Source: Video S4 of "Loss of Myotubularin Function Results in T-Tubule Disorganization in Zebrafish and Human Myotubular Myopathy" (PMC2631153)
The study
The authors inject zebrafish embryos at the 1-4 cell stage with antisense morpholinos to reduce myotubularin, a lipid phosphatase whose gene is mutated in human X-linked myotubular myopathy. They then examine movement, muscle structure and muscle function, comparing with embryos injected with a control morpholino of random sequence.

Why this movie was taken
It is part of the motor behaviour tests. One myotubularin morphant at 72 hours post fertilization is touched on the head, yolk sac or tail with a pair of No. 5 forceps, and its response is filmed. A matching movie (Video S3) shows a control morphant. Single panel, greyscale video through a dissection microscope (about 20×), no fluorescent marker. The paper gives capture at 30 Hz; the clock printed at top left appears to be in seconds and runs from about 2.636 to 5.005 (72 frames). No scale bar in the frames. Which of the three myotubularin morpholinos was used is not stated for this movie; the start-site (ATG) one was the main one.

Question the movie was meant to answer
How does a larva with reduced myotubularin respond to touch, and how does it move afterwards?

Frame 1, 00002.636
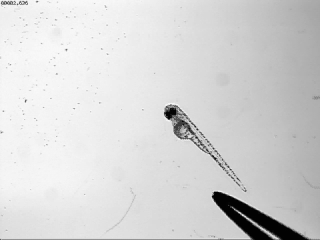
This morphant larva is at rest, before any touch, with its touch-to-swim system idle: the trunk is straight, no bend shows that the muscle on either flank is contracting, and the closed forceps lie near the tail tip without contacting it. It lies on its side, exposing the pigmented eye, round yolk, tapering yolk extension and melanophore stripes along the trunk. That posture alone is not evidence of weakness, since larvae of this age have not usually inflated a swim bladder and often rest this way.

In normal larvae, Rohon-Beard neurons sense touch on the trunk and tail, and trigeminal neurons on the head. They excite hindbrain reticulospinal cells, including the Mauthner cell, and spinal circuits. Motor neurons then drive a fast, deep body bend, followed by alternating left-right contractions that travel tailward and push the larva away. Each contraction needs depolarization of the muscle membrane to trigger calcium release at the triads; in zebrafish the depolarization made at the nerve-muscle synapses can be enough, because larvae lacking muscle sodium action potentials still escape normally (PMC12021243).

Myotubularin removes the 3-phosphate from PI3P and PI(3,5)P2, lipids that control membrane traffic, so its loss could plausibly disturb those muscle membranes. The touch tests the whole chain: a missing response could be sensory, neural or muscular, whereas a started but weak one would point toward motor output. A single still frame cannot show strength.

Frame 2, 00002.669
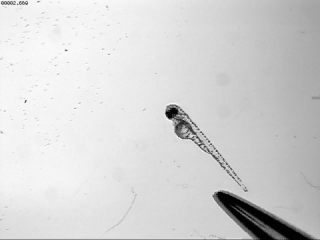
The larva's touch-to-swim system stays idle over these 33 ms: the trunk is still straight from head to tail tip, so no muscle contraction strong enough to bend the body has begun on either flank. The small displacement of the larva is not swimming, because its body keeps its shape and specks in the dish shift by a similar amount.

The forceps are moving but still appear separated from the tail, so the Rohon-Beard endings in the tail skin have probably not yet been stimulated. Larvae of this age can also sense water motion through hair cells of the ear and lateral line, but any flow the forceps make here has not triggered a visible start. In normal larvae, a fast escape bend usually begins within tens of milliseconds of an effective stimulus. Without visible contact, this stillness says nothing yet about sensory, neural or muscle function in the morphant.

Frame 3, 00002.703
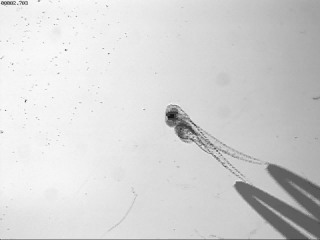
The larva's tail has now been touched, so its Rohon-Beard endings there have very probably been stimulated, but the first bend looks imposed by the forceps rather than made by muscle. This frame blends two moments: in one the trunk is still nearly straight with the forceps at the tail tip, and in the other the forceps have swept onward with the tail tip against them.

The tail curves toward the larva's back, away from the yolk side, and in the direction of the push. Because swimming muscle on the two flanks mainly bends the body left or right, a dorsal bend in a larva lying on its side fits passive deflection. The head shifts the opposite way, as expected if the body is also being levered around.

A small active contraction could be hidden within this push. Whether the morphant senses the touch and recruits its motor circuits remains open until the tail moves independently of the forceps.

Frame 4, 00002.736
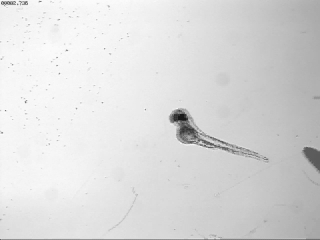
The larva's tail is now free of the forceps, yet the body stays bent, which is the first hint that its own muscle may be contracting. The forceps have pulled clear while the tail tip remains about where they left it. The bend now lies mainly in the front trunk, behind the head and over the yolk, and the tail beyond it is nearly straight. In the deflected phase of the previous frame, the curve was spread along the trunk and tail.

A bend starting in the front trunk would fit reticulospinal drive recruiting one flank, so sensing and motor recruitment probably work at least partly. Slow passive recoil and leftover spin from the push could also hold this shape, however. The dark eye area has widened, so the larva may be rolling, although blended moments could also widen it. A roll could bring a sideways bend into view.

The larva has not swum away: its head has shifted only slightly, toward the tail. One frame after contact is too early to call that weak.

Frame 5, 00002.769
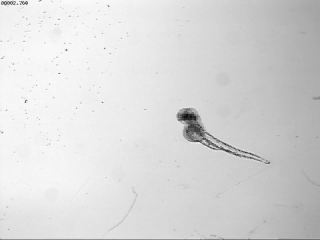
The morphant is probably contracting muscle in its front trunk, because its bend tightens with no forceps near it. The head and yolk shift tailward while the tail tip barely moves, bringing head and tail closer together. Passive recoil should instead straighten the body, so that explanation weakens, although leftover spin or a roll that foreshortens the larva could contribute. The dark eye area now seems to have two centres, perhaps both eyes, which would fit a roll.

If the contraction is active, the tail touch has passed through sensory neurons to motor neurons and muscle, at least partly. Propulsion is what is missing: the tail stays nearly straight and sharply outlined, with no sign of a wide tail beat. Normal larvae at this age usually complete the first bend in roughly 10 ms and would probably be swimming by now. This begins to suggest weak or slow motor output, but cannot separate faulty muscle from reduced neural drive.

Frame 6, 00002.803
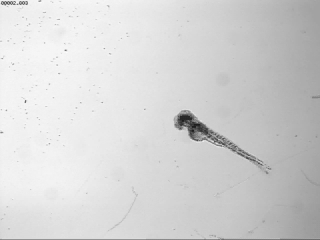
The morphant is now unbending: the front-trunk curve has largely gone, and the body is almost straight from head to tail. The head and tail have swung toward the yolk side while the mid-trunk moved the opposite way, as expected when a free body opens its own bend in water. Because the bend first tightened without the forceps and then released, a brief contraction followed by relaxation is now more likely, though elastic recoil or continued rolling could contribute.

The tail is still moving. This frame blends two moments, with two tail-tip positions, both on the yolk side of its previous place. That could be the start of a counterbend, driven by motor neurons exciting the opposite flank, or just follow-through.

The larva has gained almost no distance about 100 ms after contact, when a normal larva would typically be swimming. This strengthens the hint of weak motor output, but at 30 Hz very fast beats could be missed, and muscle and neural causes remain unseparated.

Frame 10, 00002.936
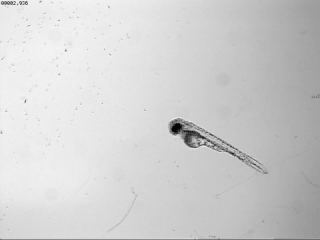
The morphant has made an active counterbend, then relaxed. With no forceps near it, the larva rolled until both eyes showed, and its rear trunk and tail curved strongly toward the side opposite the first bend. Follow-through from the push would hardly deepen a bend this late, so motor neurons very probably excited the other flank. The touch has therefore probably passed through sensory and spinal circuits to muscle that can still contract, and left-right alternation is at least partly intact.

The bend peaked near clock 2.869, roughly 165 ms after contact, then faded toward the tail tip. By now the trunk is straight and the larva has rolled back onto its side, perhaps passively. This single bend took about 130 ms, whereas normal larvae typically complete several beats in that time, and it moved the body less than about a tenth of its length. Weak or poorly sustained muscle force would fit, but so would reduced neural drive. Whether more beats follow remains to be seen.

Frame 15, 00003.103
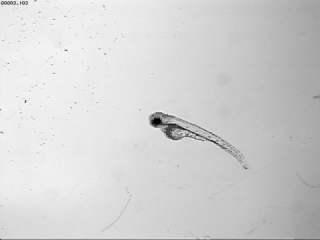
The morphant is now swimming, though slowly: it moves steadily headfirst by about an eighth of its length in 167 ms, after subtracting the drift of the dish. It had hardly any headfirst speed before and the forceps are gone, so repeated muscle contractions are probably producing this thrust. Within one frame the rear trunk and tail take up a curve toward the yolk side, and they then hold it, with only slight easing and deepening, while the front stays fairly straight. Spinal circuits are therefore probably still driving caudal muscle about 400 ms after contact, making a complete failure of sensation, motor drive or contraction unlikely.

No matching bend toward the back appears, but that does not show one-sided activity. The larva lies mostly on its side, so left-right beats would largely point toward or away from the viewer, and 30 Hz could miss fast ones. Normal escapes at this age typically cover several body lengths in this time. Low propulsive output is now better supported, whether from weak muscle or reduced neural drive.

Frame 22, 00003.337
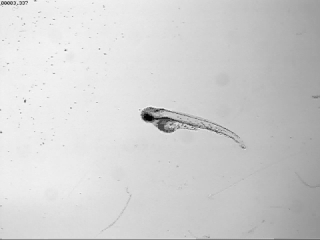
The morphant is still swimming, but its thrust is dwindling: it gained only about 8% of its length in 234 ms, roughly half its earlier speed. Water drag quickly stops a larva this small and slow, so coasting alone probably cannot account for the continuing advance. Spinal circuits are likely still driving small caudal contractions about 630 ms after contact. The tail's curve toward the yolk side steepens from clock 3.236 to about 3.303 and then eases, and its doubled outline in several frames shows that it is moving faster than the camera can resolve.

The tail also swings steadily toward the back, while the head first rises and then dips, turning the body axis by about 10°. This turn could come from uneven thrust, a partial roll or recoil, so it is not evidence of one-sided drive.

The morphant's response is thus prolonged but feeble, making a complete block less plausible than low force per beat. Poor muscle activation or contraction could explain that, as could weaker motor drive.

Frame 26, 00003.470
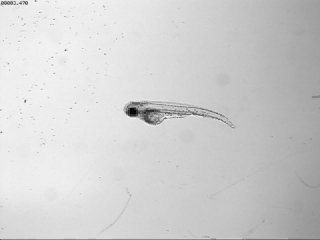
The morphant is still swimming about 770 ms after contact and has picked up speed: it advances headfirst by roughly 13-15% of its length in 133 ms, with almost no drift of the dish. This is about three times its previous pace, so the "dwindling thrust" I described was a temporary lull rather than steady failure. Regaining speed without the forceps requires fresh muscle work, so spinal circuits are very probably still driving contractions and the muscle has not simply run down.

The tail keeps its curve toward the yolk side while swinging toward the back, turning the body axis by another 8° or so. The head's profile changes back and forth between frames, which could be rocking caused by side-to-side beats pointed partly toward the viewer; the camera cannot resolve the beat rate.

At about one body length per second, thrust remains far below a typical normal escape. Low force per beat still fits, with weak muscle and reduced motor drive unseparated.

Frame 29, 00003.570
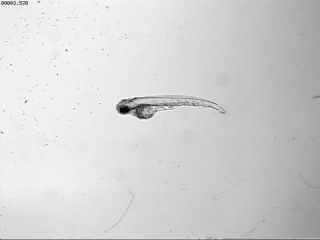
The morphant is still swimming headfirst about 870 ms after contact, covering roughly 10% of its length in 100 ms after subtracting dish drift. This is close to its previous pace, though the steps shorten toward the end. Without fresh contractions, water drag should have stopped it by now, so spinal circuits are probably still driving caudal muscle. The tail's outline multiplies at clock 3.503 and then sharpens, which fits at least one beat too fast for the camera, with no wide stroke visible.

The tail keeps curving toward the yolk side while swinging another 6° or so toward the back, pivoting near the head. The eye's outline and the melanophore stripes change together, so the body is probably also rolling. Because the trunk looked straight at rest, this persistent curve more likely reflects sustained or uneven muscle activity seen obliquely than a fixed deformity, though a bend hidden by the starting view is possible.

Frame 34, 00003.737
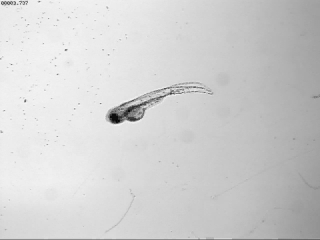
The morphant is still swimming about 1.03 s after contact, and its path now curves toward the yolk side. The head advances by roughly 12% of its length in 167 ms, with little dish drift; its steps are short at first and about double from clock 3.637, so thrust recovers again after the slowing I noted. That renewed push makes coasting unlikely and fits continuing spinal drive to muscle.

The tail's curve eases near clock 3.670 and steepens again by 3.704, while its outline doubles at 3.604 and 3.737. The eye also alternates between flatter and rounder profiles, so the body is probably rocking with left-right beats that the camera undersamples.

The body axis turns by about 15°, faster than before, as the head dips and the tail swings toward the back. Uneven bending or roll could steer this turn. The response is sustained, but still slow at under one body length per second, which favours low propulsive output over early exhaustion without identifying muscle or nerve as the cause.

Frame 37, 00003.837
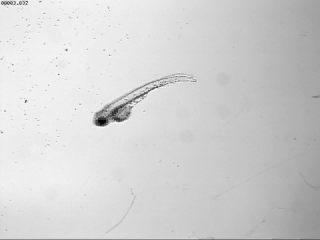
The morphant is still swimming about 1.13 s after contact, and somewhat faster: its head advances by roughly 12% of its length in 100 ms, with almost no dish drift, or about 1.2 body lengths per second. The advance is uneven. In the first 33 ms the head moves only about 3% of body length, as before, while the tail swings toward the back; each of the next two steps is about 5%. Such a surge is hard to get by coasting, so motor neurons are probably still triggering contractions that produce pulses of thrust.

The tail's curve toward the yolk side eases at clock 3.770, then returns by 3.837, while the eye flattens, rounds and flattens again. This fits continued rocking with undersampled beats. The body axis turns another 9° or so, with about half of that in the first step, so the turn is slowing as the larva moves ahead.

Repeated recovery of speed argues against progressive fatigue so far. Output remains well below a typical normal escape, from weak muscle or reduced drive.

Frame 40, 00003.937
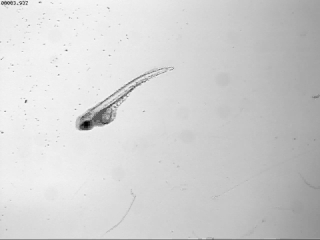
The morphant is still swimming about 1.23 s after contact, and its caudal muscle now makes the clearest tail stroke since the counterbend. At clock 3.904 the tail appears in two positions in one blended frame: a stronger outline curved toward the yolk side and a fainter, straighter one. The straighter position matches the next frame, so the tail probably swept toward the back by roughly 9% of body length within about one frame.

The head barely advances before this, then takes two large steps. It gains about 15% of body length in 100 ms, its fastest pace so far, so the stroke is probably producing thrust. The tail's unbending also supports muscle activity, rather than a fixed deformity, as the cause of its earlier curve. A changing yolk and eye profile suggests continued rolling, which may exaggerate the swing.

Fatigue is still not apparent, although speed remains well below a typical normal escape. Weak muscle and reduced motor drive remain unseparated.

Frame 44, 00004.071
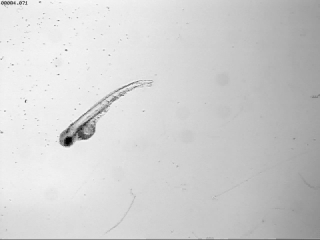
The morphant is still moving headfirst about 1.37 s after contact, but the thrust from its last strong tail stroke is fading. The larva covers about 21% of its length in 134 ms with almost no dish drift. Its first step, about 7-8% of body length, matches the previous fast pace, then each step shortens to about 3%. Head and tail tip slow together and no wide tail sweep appears, so water drag is probably now outweighing muscle thrust. I argued against coasting where speed recovered; this smooth slowing could be largely a glide.

Muscle is probably not wholly silent. The rear tail bends back toward the yolk side as the head veers the same way, which fits renewed or sustained caudal contraction. The changing eye and yolk profiles also suggest a roll, which could exaggerate that curve, and small fast beats could escape the camera.

Earlier lulls were followed by recovery, so this could be a pause in motor drive rather than muscle fatigue. Whether speed returns will help distinguish them.

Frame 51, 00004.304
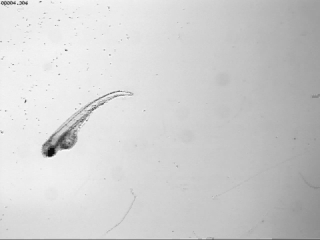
The morphant is still swimming about 1.6 s after contact, and its slowing has stopped rather than run on to a halt. The head gains about 18% of body length in 233 ms with no dish drift. Its steps stay near 2-3% per frame at first, then rise slightly to around 3-4% by clock 4.271. At this size, drag should quickly end a glide, so the largely passive coast I suggested last time now looks unlikely as an account of this interval. Spinal circuits are probably still driving small contractions, with no sign of progressive failure.

The larva travels nearly along its own body axis, which turns by only a few degrees, so steering has almost ceased. The tail stays curved toward the yolk side, with only slight changes near its tip, and the eye rounds then flattens. That fits small beats with rocking, which the camera may undersample. At about 0.8 body lengths per second, the response is persistent but weak; muscle and neural causes remain unseparated.

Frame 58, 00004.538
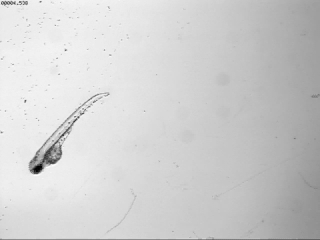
The morphant is still swimming about 1.8 s after the touch, now at a nearly constant pace. The head gains roughly 19% of body length in 234 ms, about 0.8 body lengths per second, in similar steps of around 3% per frame and with no dish drift. Holding speed against drag needs continuing muscle work, so spinal circuits are probably still cycling long after the brief sensory input ended.

The larva is steering toward its yolk side again. The line from head to tail tip turns by about 12-13°, and most of this is a real change of heading, because the front trunk itself turns by roughly 7-8° while the tail keeps its curve. Only in the last two frames, near clock 4.504-4.538, does the tail unbend toward the back and add the rest. That late unbending further argues against a wholly fixed curve, though slight rolling, suggested by the changing eye profile, may contribute. The steady curve before it would fit uneven bending steering the swim. No wide stroke appears.

In normal larvae, slow muscle fibres alone power slow swimming, and fast fibres are added as movements get stronger (PMC11697752). Poor recruitment or force in fast fibres could therefore explain this persistent, weak output, but that is a guess; reduced motor drive would look similar.

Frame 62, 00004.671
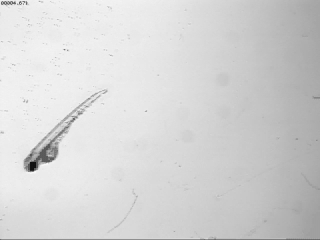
The morphant's propulsion has nearly stopped, about 1.9-2 s after the touch. The head moves only about 5-6% of body length, much of it sideways toward the back, leaving roughly 2% of headfirst progress in 133 ms, well below the earlier 0.8 body lengths per second. The dish shifts only at the end, so drift does not explain the slowing.

The tail's curve toward the yolk side eases, and head and tail both swing toward the back with almost no turn of the body axis. A body opening its bend moves this way, so caudal muscle is probably relaxing. The eye's changing profile suggests that slight rolling adds to the apparent straightening. No clear tail stroke appears, though small fast beats could be missed.

This fits spinal drive winding down at the end of a swimming bout. Muscle fatigue would look similar, and earlier lulls recovered, so the bout may not be over.

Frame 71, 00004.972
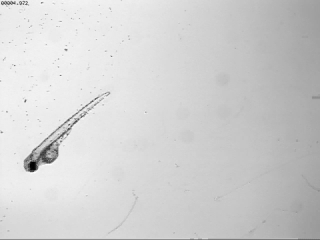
The morphant's swimming bout has ended, at least for now. Over the last 300 ms the head stays in place within 1-2% of body length once small shifts of the dish are removed, and no tail stroke or blurred tail outline appears. Spinal circuits have probably stopped cycling about 2 s after contact, as also happens at the end of bouts in normal larvae. The halt therefore does not by itself show muscle fatigue; a second touch would be needed to test that.

The last of the swimming curve relaxes first: the mid-trunk eases toward the yolk side and the body straightens by about 1% of its length, finishing by clock 4.738. Elastic recoil of body wall and notochord as muscle relaxes would explain it, which further supports the earlier curve being largely a swimming posture rather than a fixed deformity. After that the body keeps one shape, and the tail only drifts about 2° toward the yolk side, probably passively as the water settles.

The larva thus felt the touch and swam, but slowly throughout: touch-evoked output was weak rather than absent, with muscle and neural causes still unseparated.

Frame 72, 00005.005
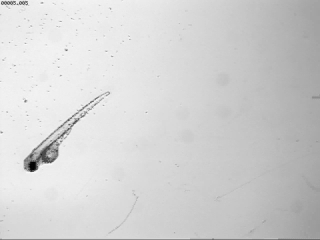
The morphant stays at rest in this last frame, about 2.3 s after the touch: head, yolk and tail tip hold their places, and no tail beat appears. Its spinal swimming circuits are therefore probably still silent. One more still frame cannot tell a normal end of a bout from muscle fatigue. The trunk keeps a slight curve toward the yolk side, so a small part of the earlier curve could be resting shape or viewing angle.

Across the movie, a tail touch was followed by a slow counterbend and then a long, slow swim. The path from skin sensory neurons to contracting muscle therefore works at least partly, and the deficit lies more in propulsive output. Impaired calcium release at the triads could weaken each contraction, but that is a guess: this movie cannot exclude reduced motor drive or general morpholino effects. The control movie and direct study of the muscle are needed to decide.

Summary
Touch excites skin sensory neurons, which recruit hindbrain and spinal circuits; motor neurons then make trunk muscle contract and bend the body. The morphant lay still until forceps pushed its tail near clock 2.703. Its first bend was at least partly imposed by the forceps. The front-trunk bend tightened after they left (2.769), probably through muscle contraction, and an opposite bend peaked near 2.869. This counterbend was very probably active and lasted about 130 ms.

From about 2.94 to 4.6 the larva swam headfirst, mostly at 0.3-1.5 body lengths per second, with a brief peak above 2 near 3.9-4.0. Speed repeatedly fell and recovered, so spinal circuits were probably still driving contractions. It steered in one direction: its body axis turned about 75° toward the yolk side, some 60° between 3.2 and 3.9 and another 12° or so between 4.3 and 4.54. Propulsion nearly stopped by 4.671; the body finished straightening by 4.738, and the larva stayed at rest through 5.005. The head ended about 1.3 body lengths from its start.

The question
The movie answers that this morphant responds to a tail touch, but weakly: contact and the first bends (2.703-2.869) move it little, and the swim that follows (2.936-4.6) is slow and ends in a stop (4.972-5.005). The control larva of Video S3, pushed on the tail in a similar way, bent into a deep S within about 17 ms of its last straight image, then covered about half a body length every 17 ms, near 30 body lengths per second. Its head reached the edge of the field within about 50 ms, and it was gone by about 100 ms. The morphant's best brief speed is less than a tenth of that. The path from skin to muscle therefore works at least partly, while propulsive output is low.

The movie cannot show whether muscle, motor drive or a general morpholino effect is responsible. The pair shows one larva and one touch each, and 30 Hz blended frames hide fast beats. In another study, myotubularin morphants at 3 days also had reduced touch-evoked movement, with disorganized triads in their muscle (PMC3688503), which makes a muscle cause plausible without proving it here.

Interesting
1. The tail stayed curved toward the yolk side through nearly all of the swim, the path bent the same way, and the tail largely straightened at rest. This could reflect uneven muscle activity that steers the larva, or left-right bends seen obliquely in a rolled larva. I am moderately sure it is not wholly a fixed deformity. Filming from above and the side together would test this.

2. Swimming persisted for about 1.7 s, with recoveries of speed. Slow fibres may be relatively spared while fast fibres, or their recruitment, fail. This is a guess, although rapid fatigue seems unlikely within this bout. Calcium imaging and force recordings from each fibre type, plus repeated touches, would test it.

3. The counterbend was slow, and steady propulsion began only after about 230 ms. Muscle could contract weakly, or the escape command could be weak or delayed. I am fairly sure of the slowness but unsure of its cause. Filming at 500-1000 Hz, with motor-nerve recordings in paralysed larvae, would separate these; rescue with myotubularin RNA would test specificity.

